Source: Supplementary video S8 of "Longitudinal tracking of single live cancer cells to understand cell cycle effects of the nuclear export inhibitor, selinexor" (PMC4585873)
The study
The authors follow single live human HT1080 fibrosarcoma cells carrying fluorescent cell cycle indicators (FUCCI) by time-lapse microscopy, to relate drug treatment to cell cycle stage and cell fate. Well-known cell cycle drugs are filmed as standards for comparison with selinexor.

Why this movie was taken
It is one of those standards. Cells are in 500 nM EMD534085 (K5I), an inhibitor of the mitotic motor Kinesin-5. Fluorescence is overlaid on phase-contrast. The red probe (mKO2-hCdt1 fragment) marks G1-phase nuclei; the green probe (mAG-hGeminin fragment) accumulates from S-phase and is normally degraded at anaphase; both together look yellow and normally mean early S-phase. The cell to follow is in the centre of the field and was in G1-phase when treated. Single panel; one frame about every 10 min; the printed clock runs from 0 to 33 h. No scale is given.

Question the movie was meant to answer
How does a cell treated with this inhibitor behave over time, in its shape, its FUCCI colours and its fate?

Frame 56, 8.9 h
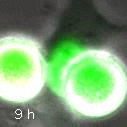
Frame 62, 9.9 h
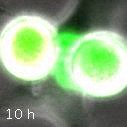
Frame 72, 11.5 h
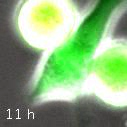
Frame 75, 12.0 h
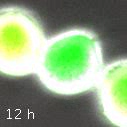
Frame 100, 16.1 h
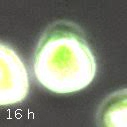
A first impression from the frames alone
HCdt1 probe returns during mitotic arrest while Geminin stays high, apparently timed from mitotic entry. Seen: the two neighbours show Geminin alone early after rounding, then gain hCdt1 in the order in which they rounded. The tracked cell has no hCdt1 at nuclear envelope breakdown (about 11.5 h). It starts gaining it about 1.5 h later and is plainly mixed by about 15 to 17 h, with no anaphase-like Geminin loss. Background: FUCCI double positivity normally means early S-phase, and the Cdt1 fragment of this reporter is an SCF-Skp2 substrate. Inference: Skp2-dependent destruction weakens in prolonged mitosis while synthesis continues, so hCdt1 might act as a clock of arrest duration. Similarly bright cells differ in hCdt1, so the halo alone does not explain it.

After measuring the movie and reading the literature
Cells stuck in mitosis regain a G1 marker
Three touching cancer cells stuck in mitosis by a Kinesin-5 inhibitor regained the red G1 marker while staying green, in the order in which they entered mitosis; the source paper already reports this and proposes the same cause.

No test of mechanism is possible from these movies, and the effect is already in the source paper. With that said, the first reader's observation is right.

In 3 of 3 touching cells arrested by a Kinesin-5 inhibitor, the red Cdt1 marker returns while the green Geminin marker stays high. The blue channel of the overlay shows phase-contrast alone, so red minus blue removes the halo that hides the signal. In the tracked cell Geminin disperses at 11.5 h; red stays at zero (0.5 +/- 1.3) as the cell rounds, rises from 13.0 h and reaches 97 units at 16.1 h. At 11.5 h the left, right and tracked cells read 128, 55 and -2, in their rounding order. A shared clock, focus or lamp change cannot give that. Roundness and bleed-through fail because the tracked cell is first round, bright green and red-free, and because untreated mitotic cells and an RO-3306-arrested G2 cell stay at 5-13 units. One of one Taxol cell repeats the rise.

The clock claim is weaker than the order suggests. Entry can be timed in only two cells. They first leave baseline after 1.1-1.6 h but read 75 and 46 units at 4 h, and the Taxol cell starts after about 0.6-0.7 h, from a baseline that is not zero. The marker is at best a rough timer.

Falling destruction with continued synthesis is likely but inferred. Cyclin A loss is a candidate: Cdt1 docks cyclin A and cyclin A/Cdk2 marks it for Skp2. Against it, Cdt1 escapes Skp2 in G2 while cyclin A is high, and it still binds cyclin A in nocodazole-arrested cells. A simple switch-off should give a straight rise; the tracked cell accelerates from 21 to 37 units/h. Gradual loss of destruction, more synthesis or slow reporter maturation remain open. Green is clipped, so a partial Geminin loss is unseen.

The paper says that all arrested cells regain red without losing green, plots it in Fig 2c and Supplementary Fig S1g, describes it in the legends of this and the Taxol movie, and proposes reduced SCF activity and a background clock. Fig 5e shows the same cells spending nearly half their time yellow. A HeLa study with another drug confirms the double-positive cells are mitotic. The stated 3-4 h and my 1.1-1.6 h agree once the threshold is considered: a higher cut-off gives 2.6-3.9 h in the same cells. Little is left as new.

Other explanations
1. Halo, rounding or thickness: about 2%. Tracked cell is round, bright green and red-free in frames 73-77; untreated round mitotic cells read 5-13.
2. Green bleed-through: about 2%. Clipped green gives R-B 5-13 in S5 and S1 and 0 at entry here.
3. Clock time, focus or lamp drift as sole cause: about 3%. Three cells in one frame read 128, 55, -2.
4. Death, shrinkage or autofluorescence: about 5% for the early rise, which starts in intact round cells; not excluded for the orange state after about 25 h.
5. Slippage into G1: about 5% in frames 53-105; cells stay round and green stays clipped, so a partial green loss is unseen.
6. More synthesis, or delayed mKO2 maturation of protein made after entry: about 20%, not excluded; the accelerating rise leaves room for it. Maturation may only add to lower destruction rather than replace it.

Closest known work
PMC4585873 (source, opened): same movie, finding, ligase explanation and clock idea. Left as new: only the ordering of 3 neighbours and the earlier first-rise time, and that time is already visible in its Fig 2c.
PMC4696839 (nearest other paper, opened): KPU-300 in HeLa-Fucci; green only in early mitosis, then red appears; double-positive cells are phospho-H3 positive. Different drug and line, flow cytometry confirms M phase. It cites Honda-Uezono 2012 (BBRC 428:224) for red fluorescence at M phase with anti-microtubule agents; that paper was not opened.
PMC7473519 (opened): Cdt1 binds cyclin A and is phosphorylated by CDK1 in nocodazole-arrested cells; concerns licensing, no Fucci timing.
PMC5294997 (opened): review; Cdt1 re-accumulates from late S/G2.
PMC4370595 (opened): Cdt1 begins to accumulate in M phase.
PMC3277280, PMC6304118 (opened, passages only): Fucci drug studies; passages returned do not describe this.

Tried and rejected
Red channel alone: saturated by the phase halo, replaced by R-B. My first draft called the rise roughly linear; the test in a check rejects this for the tracked cell and weakens it for the right one, so it is withdrawn. A fixed lag was rejected: it depends on threshold (1.1 to 3.9 h) and is about 0.6-0.7 h in the Taxol cell. The Taxol cell's R-B is not zero before mitosis and falls from 65 to about 23 before it rises, so its onset is less secure. Entry of the left neighbour and any partial loss of green could not be measured. Not runnable here: level against time in many cells, cycloheximide, Skp2 depletion, Cy mutant, constitutive mKO2.

